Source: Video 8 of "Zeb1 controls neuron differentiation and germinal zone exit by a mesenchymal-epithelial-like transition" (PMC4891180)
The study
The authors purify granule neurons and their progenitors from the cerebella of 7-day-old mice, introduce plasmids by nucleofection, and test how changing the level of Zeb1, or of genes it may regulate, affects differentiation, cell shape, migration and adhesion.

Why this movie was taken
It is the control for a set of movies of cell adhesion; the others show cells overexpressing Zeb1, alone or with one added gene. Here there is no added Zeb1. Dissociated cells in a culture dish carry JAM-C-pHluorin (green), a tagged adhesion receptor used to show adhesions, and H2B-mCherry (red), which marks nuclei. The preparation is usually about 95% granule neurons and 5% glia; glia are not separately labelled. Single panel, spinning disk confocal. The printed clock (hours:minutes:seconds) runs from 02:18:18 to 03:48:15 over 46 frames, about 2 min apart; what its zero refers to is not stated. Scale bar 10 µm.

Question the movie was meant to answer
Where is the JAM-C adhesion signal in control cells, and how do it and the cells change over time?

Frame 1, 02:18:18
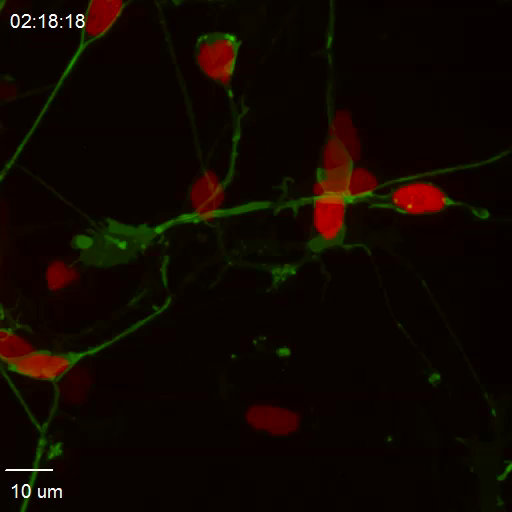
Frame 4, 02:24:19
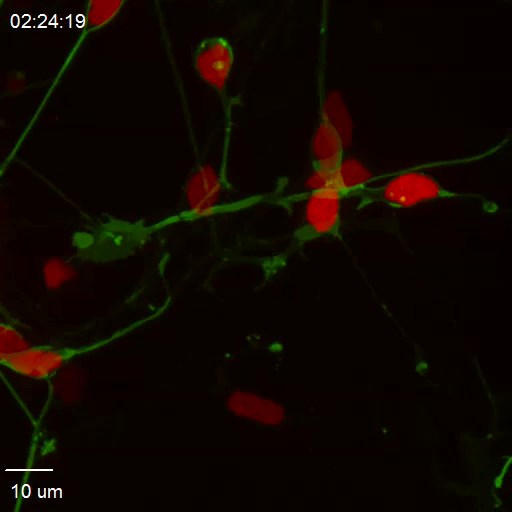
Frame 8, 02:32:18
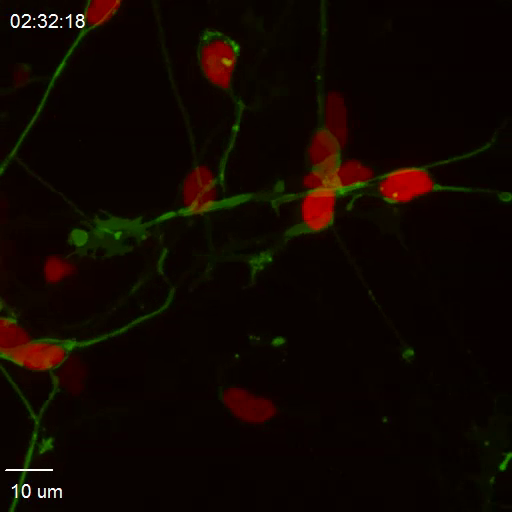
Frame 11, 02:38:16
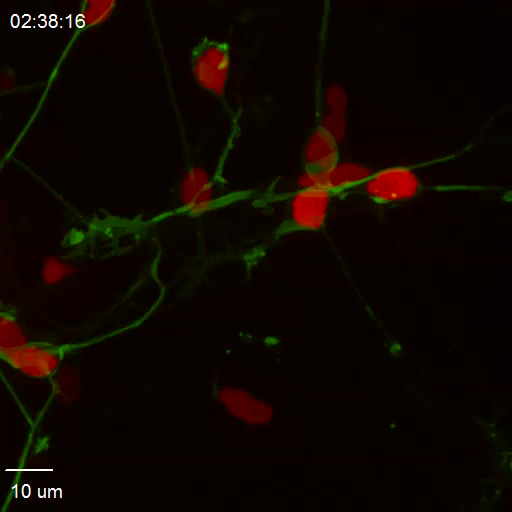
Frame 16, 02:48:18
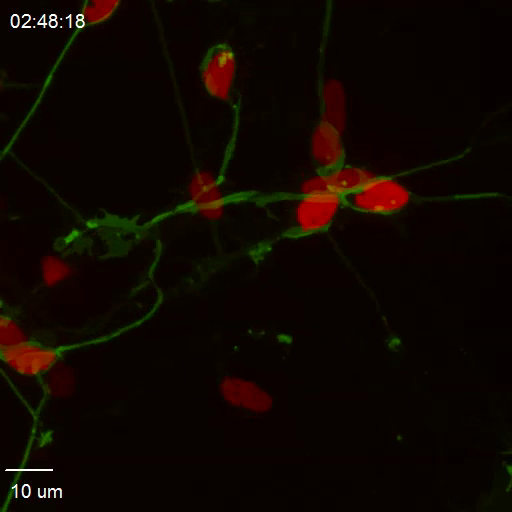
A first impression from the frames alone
A JAM-C patch appears to travel around the nucleus from the neurite side to the rear cap. Seen: early on, a compact JAM-C patch overlies the neurite-facing half of the nucleus, separate from the punctate cap at the opposite pole. Over about 25 min it shifts along one flank (near frame 10), becomes branched (frames 15-19) and ends beside the cap. Later its patches lie at or just outside the rear rim (frames 40-46). The notes describe the patches only after they reach the cap. Known: pHluorin is quenched in acidic compartments, so a visible internal pool would be near neutral (ER, early secretory or recycling) or folded surface membrane. Inference: the cap may be fed by a mobile perinuclear pool, or the Golgi/centrosome may be reorienting to the pole opposite the neurite, which could precede growth of a second process. A fine protrusion does leave the cap near frame 20, though it soon withdraws. Simple rolling of the soma would also move a surface patch.

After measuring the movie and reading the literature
Adhesion-protein patch shifts around a neuron's nucleus
In one cultured cerebellar neuron, a bright clump of a tagged adhesion protein shifts from mid-nucleus to the side away from the neurite, through a mix of the nucleus advancing and the clump itself moving; whether it lies inside the cell or on its surface cannot be told.

First, what could not be tested: there is no z-stack, organelle marker or acid wash, so whether this patch lies inside the cell or on its surface is unknown. The finding rests on one cell here and one related cell in another movie.

A granule neuron with a JAM-C cap opposite its neurite carries a bright JAM-C patch over its nucleus. The patch begins as a sheet on the right flank (frame 1), compacts by frame 4, and stays near mid-nucleus until frame 10. Its main blob is 0.26 of the way from the cap pole by frame 14; later values of 0.14-0.19 include a second spot that joins it. It splits at frame 21 and rejoins by about frame 33. From about frame 28 a dent lies beside it in the nucleus.

Two movements contribute. The nucleus advances about 6 µm toward the neurite by frame 19, but between frames 10 and 14 the shift is about half nuclear advance and half rearward movement of the patch. The nucleus then moves back by frame 25 and the patch does not return, so nuclear advance alone is not enough.

Rolling was tested imperfectly. In frames 8-16 the patch and a second green area turn the same way, by 66° and 48°. The chromatin does not: its best angle is -18°. The control recovered a synthetic 12° turn four times of four, but larger turns were not tried, and the long-lag match is only modestly above unrelated frames.

In Video 9, one cell has a branched cluster that leaves its cap, reaches the other side and later swings back. So one of two clusters ends at a cap, and feeding of the cap is not supported; here the cap was bright beforehand. A centrosome in Video 3 also changes sides, which fits an organelle. In Video 10, perinuclear JAM-C bodies appear only as a cell deteriorates, which argues that internal pools are normally dark and favours surface membrane.

The nearest paper opened, PMC4289176, reports the soma sliding past JAM-C adhesions that coalesce in the soma or trailing process, and Golgi movement of about 0.8 µm/min in stationary neurons. Splitting and rejoining beside a nuclear dent is what remains, and that paper's movies were not seen. In the source paper, the passages read and Figures 2 and 7 do not mention the patch; the other figures were not opened.

I put an internal cluster and a surface plaque or fold at about 40% each.

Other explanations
1. Surface adhesion plaque or membrane fold (about 40%). For: published JAM-C-pHluorin behaviour in these neurons; f1 sheet; brightness; late patches on the rim; turning with a second faint green area in f8-16 (patch 7° to 73°, +66°; faint area 177° to 225°, +48°; separation 148-186°). Against: splitting and rejoining over the nucleus, the dent, and the detached Video 9 cluster.

2. Rolling of the soma with its nucleus (about 12%). For: the two green landmarks turn the same way. Against: H2B texture gives 0°, 0°, -12° over 4 frames and -18° over f8-16; single-frame steps 6, 0, 0, -6, 6, -6, 12, -6, -18 (sum -12°). The synthetic +12° control was recovered in 4 of 4. Weaknesses: the control tested 12°, not 48-66°, and used copies of one frame. Correlation for f8-16 is 0.63 at best (0.47 at 0°), while unrelated far-apart pairs reach 0.37-0.50 at best (0.44 at 0° in one of four). The long-lag result is therefore only modestly above chance. Rolling about the neurite axis was not tested.

3. Debris or another cell's process lying above (about 5%): it stays with one cell for 90 min and merges with its rim.

4. Display or channel artefact (under 3%).

5. Loss of acidification in a dying cell: the capped cell keeps its neurite and nuclear size (45-53 µm²), so unlikely; death in Video 10 is itself inferred.

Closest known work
PMC4289176 (opened by keyword passages; its Figure 8 and movies were not viewed). Same: JAM-C-pHluorin in granule neurons; leading-process junctions coalesce into larger plaques in the soma or trailing process as the soma translocates past them. Golgi may lie in the cell body and in stationary neurons moves at 0.013 µm/s (about 0.8 µm/min). Left as new: only a split-and-rejoin patch over the nucleus beside a nuclear dent, in 1 cell, plus a related cluster in 1 Zeb1-overexpressing cell; this may already be visible in that paper's movies, which I did not see.

Search summaries only, not opened: PMC11469462 (Siah2/Pard3/JamC), PMC4231986 (centrosome and Golgi reorientation in cortical neurons), PMC5566985 (organelle pH).

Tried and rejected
In-plane nuclear rotation: disfavoured, not excluded (weaknesses under rivals). A first, unmasked texture test gave steps of -12 to +8° with 0° nearly as good.
Nuclear advance as the sole cause: rejected, because the patch itself moves rearward in f10-14 and the advance reverses in f19-25.
Movement to the cap as a rule: 1 of 2 clusters, rejected.
Automatic Centrin2 tracking jumps between spots; only the visual sheet is used.
Faint-area tracking fails or switches object after about f20; only f8-16 is used.
Two scripts failed (a check in part) and were rerun.
Video 12: separate round dots over one nucleus that come and go; a branched patch in another cell withdraws to the rim by f10. Neither is counted as a repeat.

